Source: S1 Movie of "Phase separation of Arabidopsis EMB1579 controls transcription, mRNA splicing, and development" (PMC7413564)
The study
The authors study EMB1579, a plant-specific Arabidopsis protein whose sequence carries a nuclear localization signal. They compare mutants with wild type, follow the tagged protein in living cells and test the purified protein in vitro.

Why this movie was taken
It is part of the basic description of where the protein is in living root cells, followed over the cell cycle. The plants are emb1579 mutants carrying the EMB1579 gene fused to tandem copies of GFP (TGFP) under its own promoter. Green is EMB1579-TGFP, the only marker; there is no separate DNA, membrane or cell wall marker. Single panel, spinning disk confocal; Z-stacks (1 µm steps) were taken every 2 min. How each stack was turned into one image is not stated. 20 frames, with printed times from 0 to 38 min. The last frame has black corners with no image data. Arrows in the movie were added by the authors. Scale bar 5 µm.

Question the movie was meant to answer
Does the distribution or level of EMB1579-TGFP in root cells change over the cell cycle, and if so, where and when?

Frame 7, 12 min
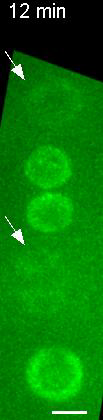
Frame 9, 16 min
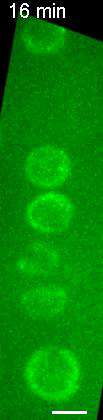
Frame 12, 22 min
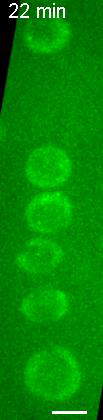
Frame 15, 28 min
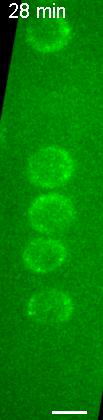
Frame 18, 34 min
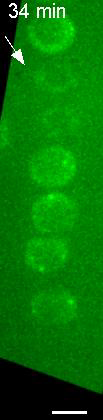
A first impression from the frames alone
EMB1579 stays dispersed for about 20 min, then returns to both sister nuclei within one or two frames. Seen: the ring is a broken trace at 12 min and gone at 14 min. The haze is nearly uniform to 30 min and barely patchy at 32 min, then two outlines appear together at 34 min and are clear nuclei at 36 min. The earlier cell goes from haze (10 min) to patches (12 min) to nuclei (14 min). Established: nuclear proteins can escape at envelope breakdown and be re-imported once envelopes re-form. Inference: so abrupt a return in both sisters favours re-import of surviving protein over resynthesis. The long gap suggests that recovery waits for telophase or a later import-competent state, not for anaphase itself.

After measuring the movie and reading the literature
Dispersed nuclear protein refills both daughter nuclei together
In one dividing plant root cell a nuclear protein stayed spread out for about 18-20 minutes after its nucleus broke down, and in both cells filmed returning (2 of 2) it began to reappear in the two daughter nuclei together and kept building up for several minutes.

What is untested comes first. There is no DNA marker, envelope marker, control cargo or photoconversion, and the projection method is not stated. Whether old protein returns or new protein arrives therefore cannot be shown. What can be measured is when local contrast disappears and returns.

Seen: in one cell followed throughout (1 of 1), the nuclear ring fades to a trace at 12 min and is gone at 14 min. Both daughters first become detectable at 32 min, above the dispersed-frame noise. The protein is dispersed for about 18-20 min. In both cells filmed returning (2 of 2), the sisters start together within the 2-min sampling; in the earlier cell the first frame is marginal. A third cell loses its ring between 24 and 26 min, with no return while visible.

The first reader overstated the speed. Onset is sharp, but all four daughter nuclei fill gradually: about 8 min in the earlier cell, with tracked positions. The mother nucleus of the fully followed cell also fades by about 40% before breakdown while the nuclei on both sides keep their contrast. The same fade in the third cell is shared by its neighbour and may be focus.

Inferred: dispersal followed by re-import. The fusion is about 260 kDa, so accumulation in a closed nucleus needs import. A brief cytoplasmic rise of about 3 counts at breakdown in the third cell is near a dilution estimate, but that is one frame in one cell, smaller than regional drift, and a summed projection would predict about 10. The mean over that cell falls 15 counts at the same moment. Partial loss is therefore open. Synchronous sisters do not decide it either, because new protein would wait for the same import-competent nuclei. Tobacco SCI1 is degraded in mitosis and reappears at telophase.

Staging comes from outside: wild-type Arabidopsis takes about 7 min from breakdown to anaphase onset. If this cell is typical, return starts 11-13 min after that, in telophase or cytokinesis. That supports the first reader's timing idea, conditionally. Nothing shows a delay peculiar to EMB1579.

The source's Fig 2C already marks disappearance and reappearance, with the text mentioning loss at membrane breakdown. It gives no kinetics or mechanism. The nearest opened paper, on EB1c in Arabidopsis roots, shows nuclear exit and return, via the spindle. Other movies cannot test this.

Conclusion: a real and ordinary open-mitosis behaviour, already displayed by the authors; only small-sample timings are added.

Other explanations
Exclusive shares with the best reading (75%):
1. Mixed (about 15%): a substantial part destroyed before or during mitosis, rest re-imported. For: excess falls about 40% in A in the 10 min before breakdown, when nuclei on both sides do not. C's whole-window mean falls at breakdown. Against: nuclear leakage, focus or swelling would look the same; C's fade is shared by its neighbour.
2. Degradation then resynthesis (about 6%). For: SCI1-GFP in tobacco does exactly this, proteasome-dependent (PMC9013909). Against: haze stays above display black throughout and sisters appear together; but haze could be background or autofluorescence, since there is no untagged control.
3. Retention on chromatin or condensate assembly without import (about 2%). Against: outlines are nucleus-sized with a dark centre.
4. Focus or crop artefact as the whole cause (about 2%). Against: neighbours stay visible; cells lose and regain signal at different times.
Separate question, EMB1579-specific delay beyond general import recovery: about 5%; no control cargo, so untested.

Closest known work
Nearest: PMC4700127 (opened at passages): EB1c-GFP, NLS-containing, leaves G2 nuclei and returns to reconstituted G1 nuclei in living Arabidopsis roots. Same organ and cycle; differs in going to spindle and phragmoplast. Left as new: only the numbers for EMB1579 (18-20 min dispersed, one cell; about 8 min refill, one cell with a filmed plateau).
PMC7413564 (source, opened): same movie, Fig 2C marks loss and return; no kinetics or mechanism.
PMC11720235 (opened at passages): GFP-NtCDKG;2 nuclear, then spindle, then nuclear again at telophase, BY-2.
PMC9013909 (opened at passages): SCI1-GFP degraded in mitosis, back at telophase; the precedent for the rival.
PMC12012799 (opened at passages): breakdown to anaphase 7.08+/-1.12 min, used for staging.
PMC7289584 (opened at passages): metazoan envelope re-forms in telophase; pores inserted in under 10 min.
PMC6527396 (opened at one passage): plant envelope proteins, late anaphase to telophase.
PMC3428529 (opened at passages): AS2-YFP keeps speckles through mitosis; a contrast.

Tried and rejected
Whole-cell bookkeeping for degradation versus dispersal: cannot decide, given drift and unknown projection. Arrow overlay as source of early signal: masked, result unchanged. Fixed masks as source of the ramp: re-run with tracked positions, ramp remains. Early loss before breakdown as a general claim: kept for A only; C is confounded by its neighbour. B onset at 10 min: marginal, not relied on. A brighter cell middle shortly before return (A 26-28, B 6-8 min): too weak for staging. Literature searches returned no plant inert-NLS re-import timing that I recognised; absence from this openly licensed subset is not proof.

